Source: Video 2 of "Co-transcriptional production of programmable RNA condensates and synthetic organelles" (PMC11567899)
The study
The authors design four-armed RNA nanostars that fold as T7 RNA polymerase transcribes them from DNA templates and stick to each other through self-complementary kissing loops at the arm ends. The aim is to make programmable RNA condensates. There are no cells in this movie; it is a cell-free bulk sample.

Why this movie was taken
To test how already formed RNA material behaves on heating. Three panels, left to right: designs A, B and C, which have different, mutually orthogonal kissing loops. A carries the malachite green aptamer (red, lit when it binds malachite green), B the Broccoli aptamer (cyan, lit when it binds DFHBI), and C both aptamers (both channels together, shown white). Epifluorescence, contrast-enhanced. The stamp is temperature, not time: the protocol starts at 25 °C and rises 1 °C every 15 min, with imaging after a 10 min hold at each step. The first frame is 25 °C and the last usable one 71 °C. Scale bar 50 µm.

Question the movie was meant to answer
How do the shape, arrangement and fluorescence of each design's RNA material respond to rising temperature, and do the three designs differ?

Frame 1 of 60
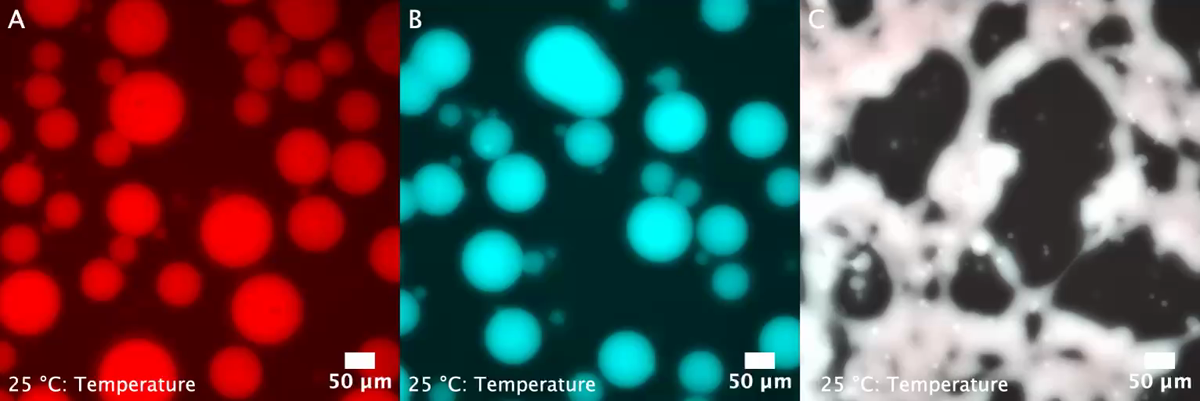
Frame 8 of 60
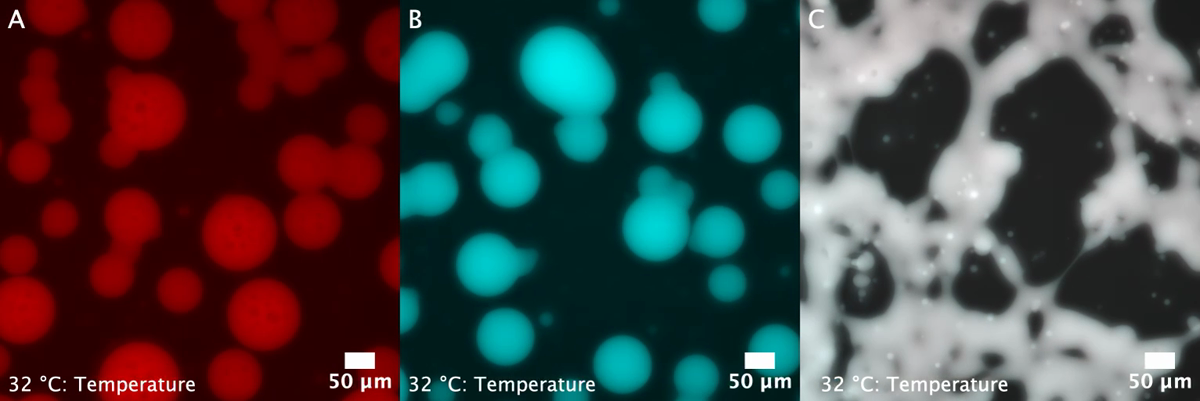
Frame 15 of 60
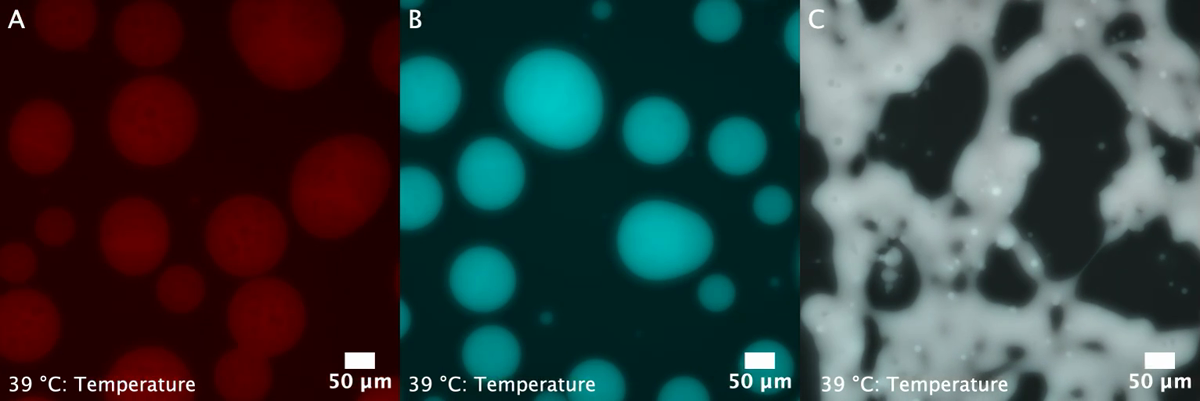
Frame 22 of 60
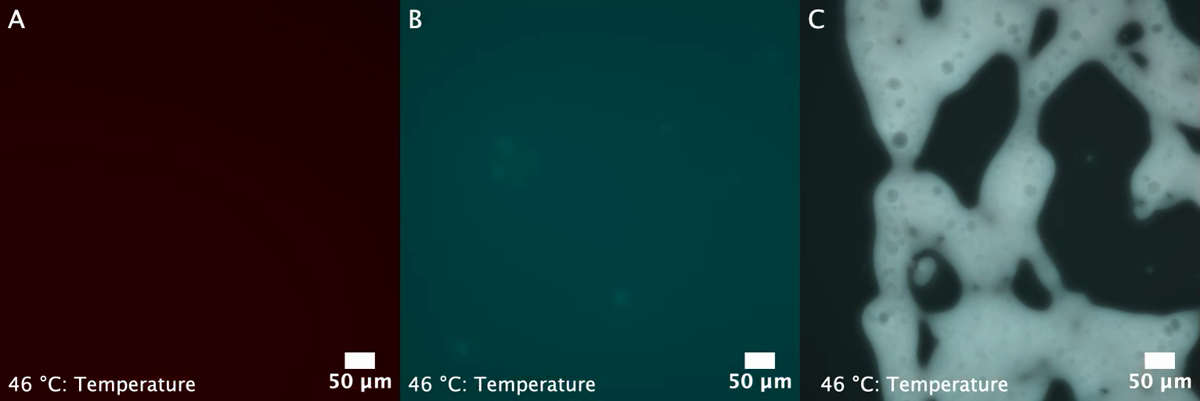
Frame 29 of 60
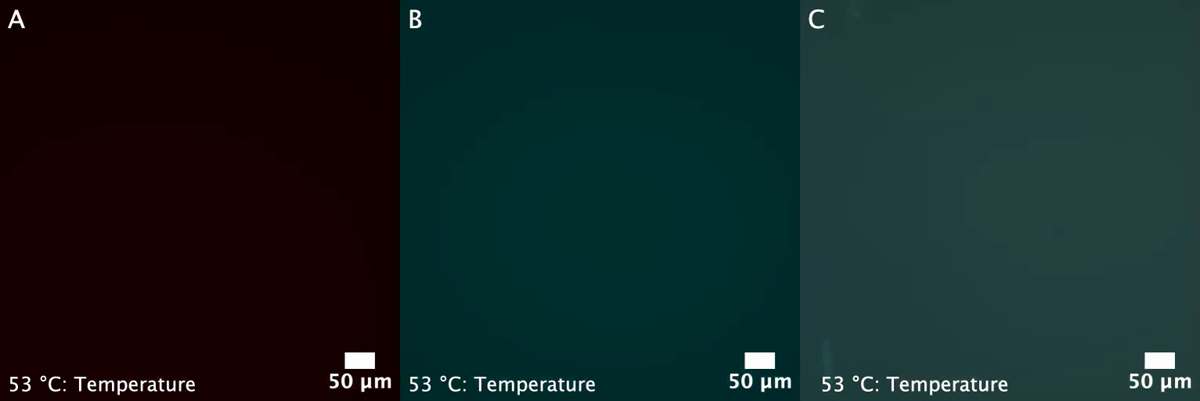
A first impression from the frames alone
The C network sweeps over small beads that hardly move, so the network itself slides or contracts. Seen: the small beads in the void keep nearly the same field position, drifting slightly the opposite way, while the void wall on the free-edge side advances past them; by about 43 °C most have been overrun or absorbed. They act as internal position markers, making stage drift a poor explanation for the network's displacement. Inference: the beads probably rest on the glass, while the network is pulled inward by surface tension or by relaxing stress stored during gelation, well before it visibly rounds.

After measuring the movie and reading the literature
Heated RNA network contracts, sliding past small beads
In the one heated field available, a gel-like RNA network warmed above the temperature at which it formed shrank sideways and slid tens of micrometres past 16 of 25 tracked small RNA beads, while 8 others travelled with it and 1 was in between.

Design C forms a continuous RNA network with dark voids holding small bright beads. The first reader said the network sweeps over beads that hardly move, so the network slides or contracts.

The core is real but too broad. Of 25 tracked beads where the network moved clearly, 16 stayed behind, 8 travelled with it and 1 was in between. In the left void 6 of 6 moved against the network, by 7-19 px, before meeting the wall. Network patches moved right by a median 45 px (76 µm) between 25 and 44 °C. Stage drift cannot produce both populations in one image. The staying beads also wander by about a pixel per step: hindered, not glued.

Slide or contract? Both are seen. Areal strain is below 0.1 % until 29 °C, then grows to about -14 % at 44 °C, starting close to the 30 °C assembly temperature. It is compressive in all four halves of the field, though about twice as strong at the left, free-edge side as at the right, and 4 of 4 measured closed voids shrink by 12-37 %. In the same design held at 30 °C, large voids instead grow and net areal strain is about -0.5 % over some 20 h. That is another sample and field, so the role of heat is inferred.

Panel B limits the claim. It has droplets and no network, yet they drift coherently by about 25 px left and 30 px down, accelerating with heat. Of two specks followed cleanly there, one stays and one moves with the droplets. Slip past specks is therefore not specific to a network, and part of C's shift may be flow, tilt or sliding. B has no consistent strain; convergent strain is what distinguishes C.

Untested: height of the beads, contact with glass, flow, network thickness, and the driver. Surface tension and relaxing gel stress fit, but every frame is a separately chosen best-focus plane, and this is one heated field.

The paper shows the frames in Figs S8-S9 but describes only swelling, holes, melting and chord length. Shrinking colloidal gels that leave clusters on glass, and network coarsening by mechanical relaxation, are known. What remains new is the material and the bead-referenced strain on heating. Needed: glass fiducials, z-stacks, a hold at 38-40 °C, and several heated fields away from an edge.

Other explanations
1. Stage or camera drift: excluded as main cause (16 staying and 8 moving beads of 25 in the same frames).
2. Flow, tilt or thermal sliding of tall material past low specks: about 25 % as sole cause, and likely part of the rigid shift. For: B droplets, with no network, shift -25,+30 px by frame 18; of 2 B specks tracked cleanly, 1 stays ((157,317) to (152,315)) and 1 moves with the droplets (about -27,+24). So slip past specks is not specific to C. Against: B shows no consistent strain (exx +0.4 %, eyy between -2.2 and +1.9 %), and A, B and C drift in different directions.
3. Thickening, wetting or rounding of struts so that voids are filled, or a changed focal plane: about 10 %. It would shrink voids too, but does not by itself move landmarks 45 px in one direction. Focus did change near frame 13.
4. Fluid backflow: plausible for the 6 left-void beads; does not explain the group median, most of which arises before frame 6, when the network is still.
5. Beads glued to glass: not supported, because they wander independently. A rough Stokes estimate for about 3 µm radius in water would give much larger steps (inference), so they are hindered, not free.

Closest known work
Nearest: PMC4906224 (opened): colloidal gels shrink like syneresis and detach from walls, leaving few clusters on the coverslip. Same: network contracts and leaves material on glass. Different: colloid-polymer gel, no heating.
PMC7875975 (opened): simulated network phase separation coarsens by mechanical relaxation, with interfacial stress and strain fields. Same physics; quench simulation, no heating or markers.
PMC11289419 (opened): RNA nanostars; hold temperature decides aggregates or spheres, slowly fusing networks. Passages read do not report contraction.
PMC11733949 (opened): condensates can swell or shrink near dissolution; salt-driven, bulk volume.
PMC6295875, PMC8641940: search result only, not opened.
Left as new: the material (RNA kissing-loop gel), the heating trigger near the assembly temperature, and the bead-referenced strain, in one field.

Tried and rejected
Results against the reading: 8 of 25 beads co-move; B specks and droplets show the same slip without a network; strain is not uniform, about half as large on the right; in Video 1 one bead moves +22.6,+16.3 px against a local network of +4.7,+5.1, so beads are not reliable fixed markers.
Void results in Video 1 are mixed: the 'centre' void jumps at frame 144 by merging in the mask, so only trends before and after are used.
Stagnation point near (425-471, -207 to -260) px in frames 11-19: not decisive, since proportional drift and strain would give it too, and uneven strain weakens it.
Strict 4 px bead linking shortened several tracks, so left-void counts rely on the looser linking plus zoomed frames.
Most seeds of the B speck tracker jumped and are ignored; its A part failed. A check failed, rerun as a check. A strain after frame 14 is unreliable.

